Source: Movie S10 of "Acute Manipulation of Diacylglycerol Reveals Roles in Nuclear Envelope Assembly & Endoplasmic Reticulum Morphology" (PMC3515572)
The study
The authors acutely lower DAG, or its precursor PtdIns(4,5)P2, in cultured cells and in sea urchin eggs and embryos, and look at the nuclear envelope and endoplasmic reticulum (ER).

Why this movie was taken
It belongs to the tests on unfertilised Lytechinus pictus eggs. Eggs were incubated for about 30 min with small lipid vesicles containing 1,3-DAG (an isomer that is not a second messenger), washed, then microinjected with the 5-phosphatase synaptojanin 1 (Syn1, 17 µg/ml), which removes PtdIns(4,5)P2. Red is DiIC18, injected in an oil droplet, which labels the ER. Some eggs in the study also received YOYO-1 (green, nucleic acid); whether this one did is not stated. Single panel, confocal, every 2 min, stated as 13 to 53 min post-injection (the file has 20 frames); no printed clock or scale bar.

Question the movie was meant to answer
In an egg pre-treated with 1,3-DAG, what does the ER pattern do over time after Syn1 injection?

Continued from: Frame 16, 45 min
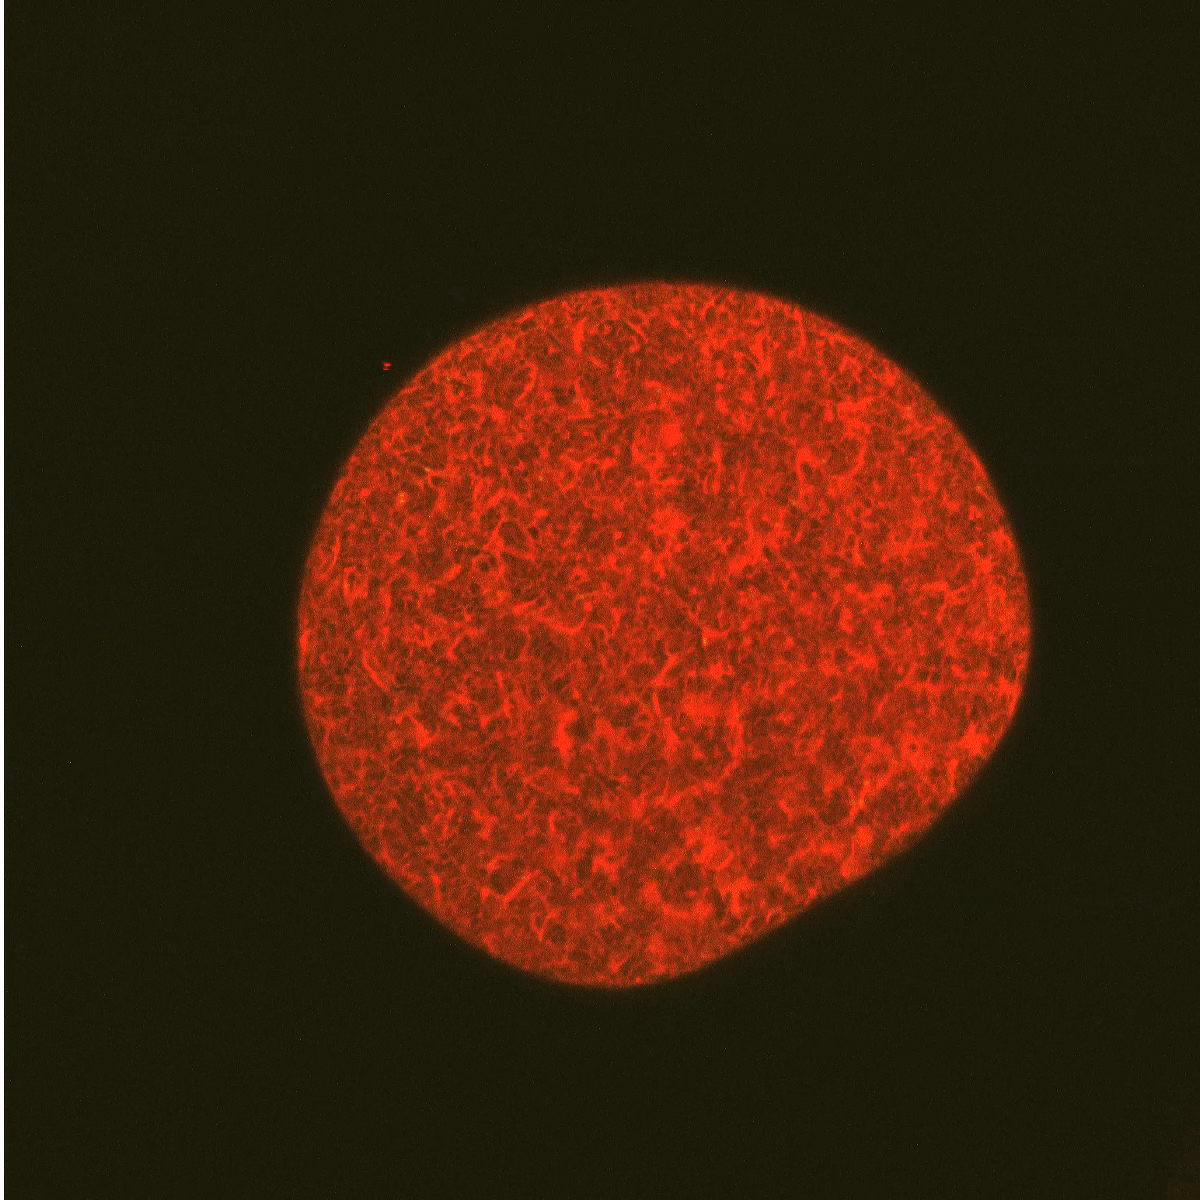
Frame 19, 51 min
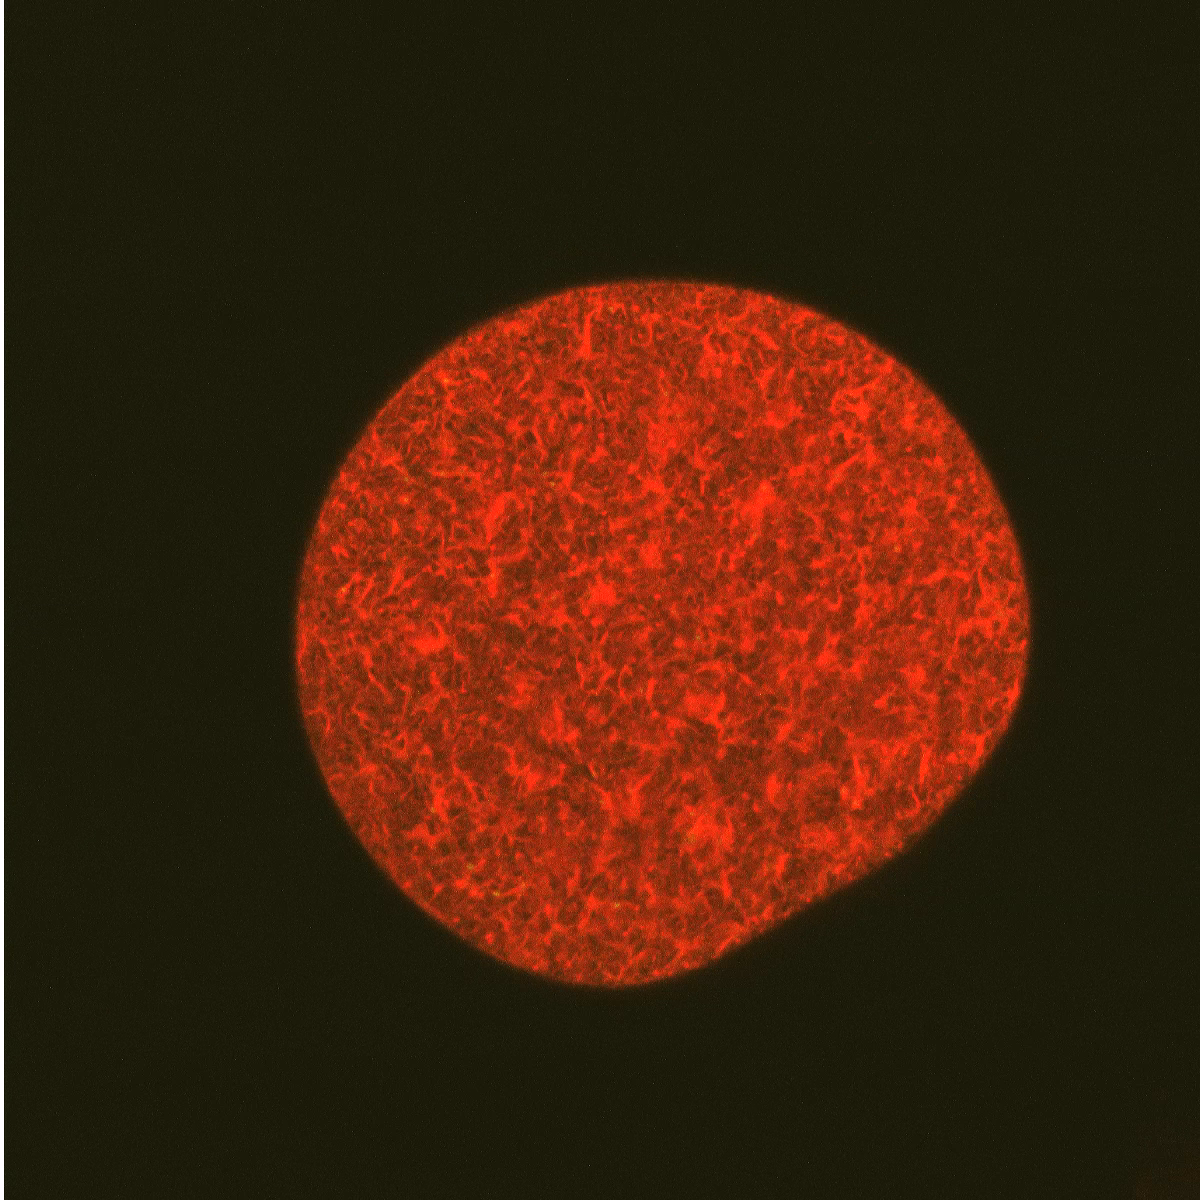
The egg keeps its ER as an extended network near the end of the recording, 51 min after Syn1 injection. DiIC18 still marks curved and forked profiles from cortex to deep cytoplasm, and many look sharply defined near the cortex. Dense membrane stays near 5% of the section, and the mottling seen at 45 min has not progressed, so tubules cut crosswise now explain it better than early fragmentation.

The network is probably still remodelling: fine profiles change between frames, while a dense patch between cortex and centre persists. Another patch near the cortex appears by 47 min, becomes compact at 49 min and is smaller by 51 min, as expected of a local sheet or membrane stack forming and shrinking, or passing through the optical section.

The companion egg given Syn1 alone ends with about 20% of its section in large dense patches. If Syn1 was equally active here, the difference fits 1,3-DAG supporting ER organisation through its physical effect on membranes rather than second-messenger signalling. Other work supports this: vesicles of phosphatidylethanolamine, another lipid with negative curvature, also prevent sheet formation after DAG loss, while phosphatidylcholine does not (PMC6824487). Proof in this experiment would need replicate eggs, a check of PtdIns(4,5)P2 loss, and evidence that 1,3-DAG was not converted to 1,2-DAG.

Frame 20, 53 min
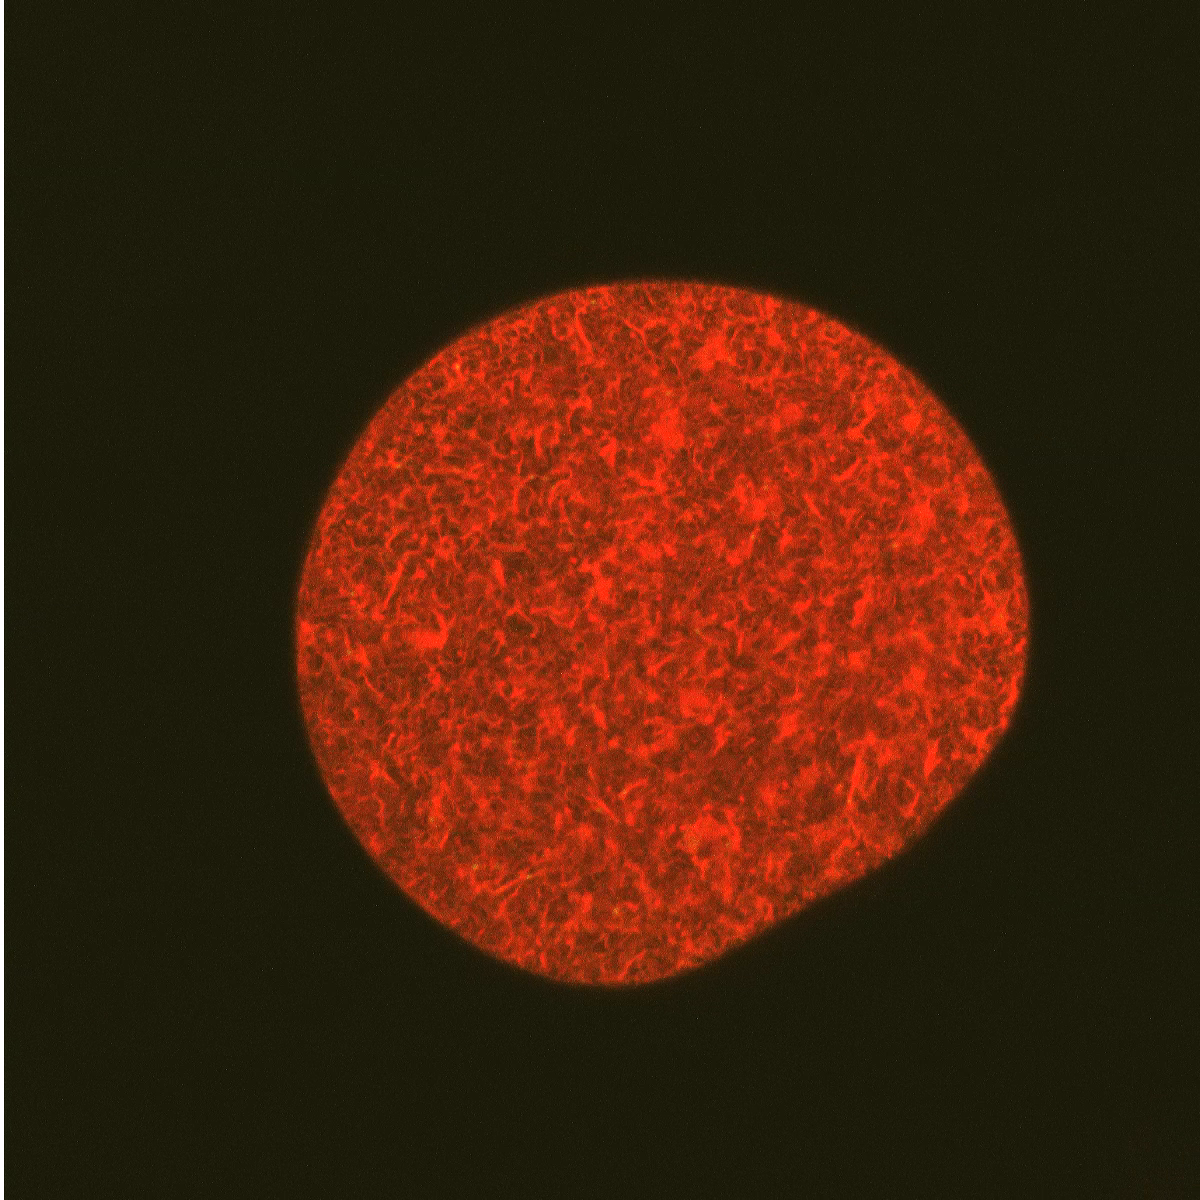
The egg ends the recording with its ER still an extended network, 53 min after Syn1 injection. DiIC18 marks curved and forked profiles from cortex to deep cytoplasm, without the large dense patches of the companion egg given Syn1 alone. Several modest patches, including one between cortex and centre, keep their places but change shape from 51 min, while most fine profiles around them are replaced. Because these landmarks remain and the egg's outline is steady, a large focus shift is unlikely over these 2 min. Much of the fine change is therefore probably real movement and remodelling of ER membrane, although thick patches would tolerate a small shift.

Over 40 min the pattern does change: dense membrane rises from about 2% of the section to about 5.5% at 38 min, then holds near 5%. In the egg given Syn1 alone it climbs from about 5% to 20%. If Syn1 removed PtdIns(4,5)P2 in both, this fits 1,3-DAG largely replacing a structural role of DAG in the membrane. DiIC18, 1.5 times brighter in one half of the egg at 13 min, is now almost even, which supports a connected ER for most of that time. The movie does not itself show Syn1 activity.

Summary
The unfertilised egg's ER is a membrane network that, in other work, stores calcium for fertilisation. Its shape depends on curvature and fusion, which cone-shaped DAG may favour. Syn1 should deplete PtdIns(4,5)P2 and so the supply of 1,2-DAG, and 1,3-DAG could replace its physical role without signalling. In eggs depleted of DAG by another enzyme, tubules convert to growing sheets and stacks (PMC6824487).

At 13 min, DiIC18 marks fine, curved, interwoven profiles throughout the egg. At 26 min the network is still extended, with thicker short strands. By 38 min it has forked strands, broad patches and wider unlabelled gaps. At 45 min it is finer and more mottled, and at 53 min it combines curved profiles with modest dense patches. Dense membrane rises from about 2% of the section to 5.5% at 38 min, then holds near 5%. A dye-free body starts to narrow at about 21 min and is essentially gone by 36 min, probably by leaving the optical section, so changed depth may explain part of the coarsening. Fine profiles keep changing while some patches persist, suggesting continued remodelling.

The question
After Syn1 injection, the ER in this 1,3-DAG-treated egg stays an extended network from 13 to 53 min. It coarsens modestly until about 38 min and then stops. The movie answers the descriptive question fairly clearly: frames at 13, 26, 38, 45 and 53 min all show curved or branched profiles from cortex to deep cytoplasm.

Protection is supported by the companion movie of an egg given Syn1 alone, where dense membrane gathers into large patches and grows from about 5% to 20% of the section. Limits remain: one egg of each kind, no pre-injection frame and no measure of PtdIns(4,5)P2. Modest sheet formation in the treated egg is possible, so protection may be partial.

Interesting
First, DiIC18 is about 1.5 times brighter in one half of the egg at 13 min and only 1.1 times at 53 min, while the average stays constant. The dim half brightens as the bright half fades, so the dye was probably still spreading through connected ER after Syn1 injection. Confidence is moderate, because changing depth could contribute; photobleaching one region early and late would test continuity directly.

Second, dense patches persist for minutes while neighbouring profiles change, most clearly from 13 to 26 min near the cortex and at 51 to 53 min. They are probably sheets, stacks or annulate lamellae, which electron microscopy finds in such eggs (PMC6824487). I am fairly sure they persist, but unsure of their structure. Z-stacks followed by electron microscopy would distinguish these, and eggs without Syn1 would show whether they are normal.

Third, the dye-free body lacks a labelled rim, lies on the side where dye is brightest and is probably large for a pronucleus, so it is probably the injected oil droplet, already depleted of dye. It seems to move in depth, since a small granule elsewhere stays in view as it leaves. Confidence is moderate. A DNA stain, a nuclear envelope marker and z-stacks would settle its identity and show whether it moved or the focus did.

